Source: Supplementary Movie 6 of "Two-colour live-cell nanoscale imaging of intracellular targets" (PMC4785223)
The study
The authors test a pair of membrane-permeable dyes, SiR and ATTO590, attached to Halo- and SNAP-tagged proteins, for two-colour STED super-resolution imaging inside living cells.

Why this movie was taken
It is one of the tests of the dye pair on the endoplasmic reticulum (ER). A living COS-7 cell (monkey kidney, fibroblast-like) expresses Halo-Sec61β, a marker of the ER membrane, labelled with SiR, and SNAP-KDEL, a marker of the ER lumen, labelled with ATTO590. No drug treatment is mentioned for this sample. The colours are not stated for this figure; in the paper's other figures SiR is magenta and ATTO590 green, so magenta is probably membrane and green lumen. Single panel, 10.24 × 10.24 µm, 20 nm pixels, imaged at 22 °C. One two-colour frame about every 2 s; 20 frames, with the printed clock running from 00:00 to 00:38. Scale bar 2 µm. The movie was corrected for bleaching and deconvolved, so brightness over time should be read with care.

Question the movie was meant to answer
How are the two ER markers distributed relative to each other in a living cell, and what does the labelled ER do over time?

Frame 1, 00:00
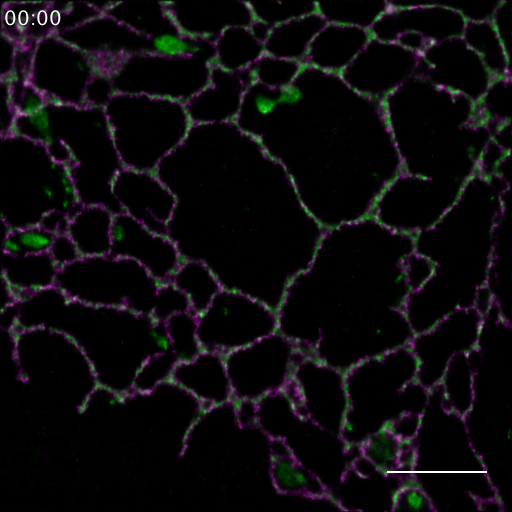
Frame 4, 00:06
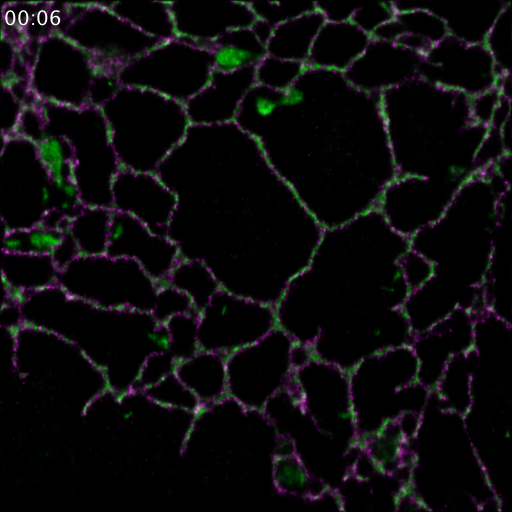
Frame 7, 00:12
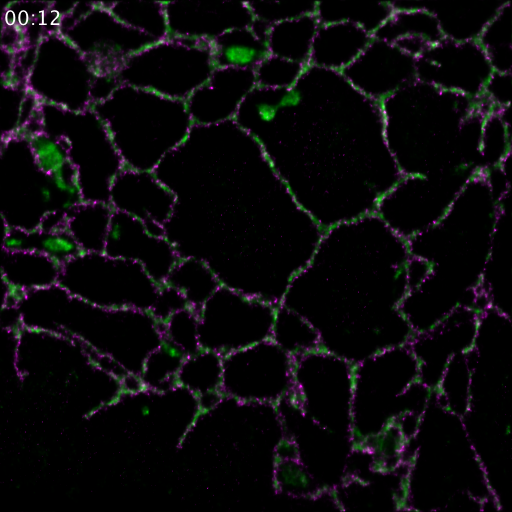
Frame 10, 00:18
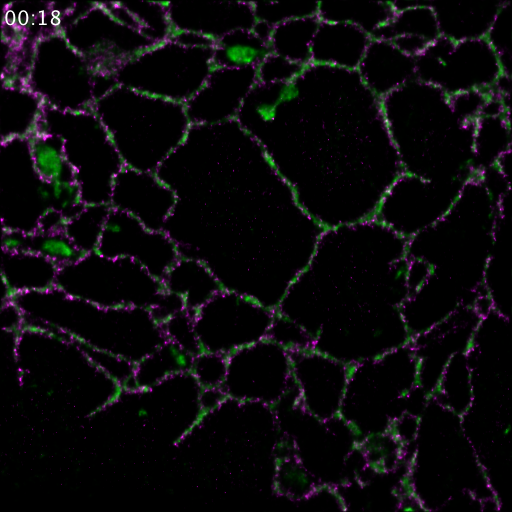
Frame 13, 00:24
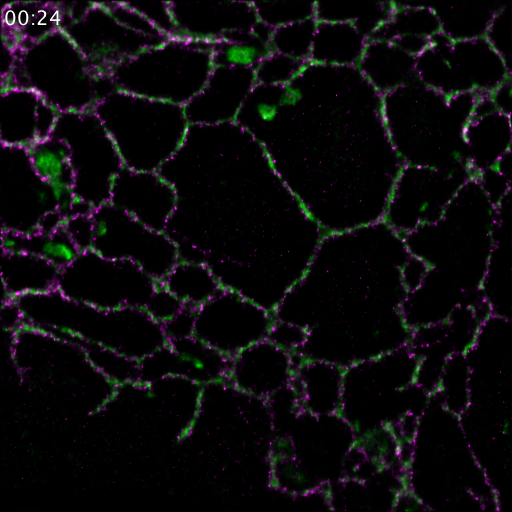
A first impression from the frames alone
The late roof tubule grows roughly along the extended path of the body that passed earlier. Seen: the uppermost body runs rightward and stops by about 00:10. Two tubules behind it then draw into a thick strand. From 00:30 to 00:36 a Sec61β-marked strand advances rightward beyond the parked body, close to the extension of its path and in the same direction. The notes describe the growth but do not link it to the body's track. Established: ER tubules and late endosomes or lysosomes can use the same microtubules, and moving organelles can pull ER. Inference: one microtubule, unlabelled here, may have served both, with about 20 s between the two uses. The body does not pull the tip, because it stays parked while the tip advances.

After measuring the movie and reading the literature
ER tubule grows beside an organelle's earlier path
In one event in one cell, a new ER tubule grows in the same direction as, but about a quarter to a third of a micrometre to one side of, the path an organelle took some 15-20 s earlier; without a microtubule label, a shared track is untested.

This rests on one event in one cell, and the shared microtubule cannot be tested in it: no microtubule label, no nocodazole, no second pair. Of the two moving bodies seen in this movie, one was followed by a parallel tubule; the other, judged by eye, was not.

A body, bright in the lumen channel, runs rightward near the top of the ER network and stops. Some 15-20 s later an ER tubule advances in the same direction, past it. Both movements are seen: the field drifts by no more than 25 nm, and membrane signal appears in gaps that were empty before.

The first account needs three corrections. Growth does not begin at 00:30: the strand behind the body brightens from about 00:20, the tip passes the parked body's upper edge around 00:24-00:26 and joins the next tubule by 00:36-00:38, at a mean of 0.20 µm/s in membrane signal; the lumen signal gives a slower, less certain tip. The strand does not clearly form from two tubules drawing together; an upper tubule already present brightens while the lower one stays visible. And the tip runs beside the extended path, not on it. Slopes agree, 6.5° against 7.9°, yet the body's centre lay 335-362 nm from the tubule line for most of its run and 228-309 nm once it slowed; ahead of it the offset from the chord extension is 213-312 nm. The body's path bends, so its extension depends on which part is extended.

Randomly placed tracks rarely have so much parallel tubule beside and ahead of them (0.5% or less). But most of the parallel tubule beside the track was there before the growth, and the event was picked because it looked aligned. The body is not pulling the tip: it had been parked about 12 s when the tip passed, and later crept backward.

One microtubule could serve both if they ride on opposite sides of it and it shifted; neighbouring parallel microtubules fit as well. In movie 7 one long straight tubule crosses junctions with no body seen ahead, so an earlier passage is not needed.

Figure 4, the only figure of this experiment, shows the field before growth; the text and supplement passages read do not mention the event. ER extension by motors, microtubule tips and moving organelles is established. Delayed reuse of an organelle's path was not found in the passages read, but two relevant papers could not be opened. Ordinary tubule extension among parallel tracks is the most likely account; cause is inferred.

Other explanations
(1) One and the same microtubule used by body then tubule, about 15%. For: the tip skims the parked body's edge; the parked offset of about 250 nm is close to body half-width (about 160 nm) plus a tubule radius and filament; a filament or ER can shift sideways in 15-20 s. Against: larger offset during the run; bent path; second moving body not followed (1 of 2); no microtubule label.
(2) Unrelated growth that happens to be parallel because ER strands already ran beside the body, about 20%. For: along-track alignment existed before growth (0.88 in frame 10); growth occurs without a body. Against: the alignment ahead of the body is rarer than random.
(3) The body clears the way or tows the ER, about 4%. Against: it is parked from about 00:12, some 12 s before the tip passes, so it does not pull the tip; its later 100 nm creep is backward. A delayed effect of its passage cannot be excluded.
(4) Artefact (drift, focus, bleach correction), about 1% for the growth itself: drift is at most 25 nm and new signal fills gaps in both channels. Saturated red pixels rise after frame 8, so strand thickness and brightness are unreliable.
The speed (0.20 µm/s, against a rough 0.85 µm/s for the movie 7 event, a check, and a published 1.09 ± 0.75 µm/s in COS7) is slow for ER growth; it does not decide between tip attachment and sliding.

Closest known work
Nearest opened: PMC11494354 (passages), COS7 ER. Tubules usually grow as motors walk on acetylated microtubules, otherwise by plus-end attachment or attachment to motile endosomes, lysosomes or mitochondria; speed 1.09 ± 0.75 µm/s. Same: tubule growth and fusion, link to organelles. Left as new, if true: delayed use of a stopped organelle's track by a tubule, which is untested here.
PMC7090928 (passages): ER sliding along existing microtubules and tip-attachment growth; reconstitution, no body.
PMC11318672 (passages): mitochondria hitchhike on ER tubules along microtubules; co-movement, not sequential use.
PMC8732269 (passages): ER proteins read microtubule modifications and set distribution of other organelles; whole-cell.
PMC8355327 (passages): fluctuations of established tubules, partly attributed to organelles.
PMC6314542 (passages): STED of COS-7 ER; nothing on this found.
Could not be opened: PMC7744115 (lysosomes regulate the ER network) and PMC3608491 (ER-endosome contact); either might contain the closest case. Friedman 2010 on ER sliding was seen only as a citation.

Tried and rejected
Drift as cause (rejected). Kymographs on the path and at ±10 px, to check where the signal lies. Body towing the tip (rejected). Zippering of two tubules as source of the strand (not supported). Random-placement null: alignment exceeds random, but was mostly present before growth and was chosen after the fact. Skeleton orientation null: angle alone is weak. Membrane/lumen ratio: the newest stretch is membrane-rich (2.7 and 2.1 in frames 17-18, about 1.1 by 19-20, global about 1.0), and the movie 7 new tubule is also lumen-poor with dyes swapped; a separate lead based on dim pixels. The body detector in movie 7 is not usable as a negative, since it also flags other luminal signal; absence of bodies there is by eye.

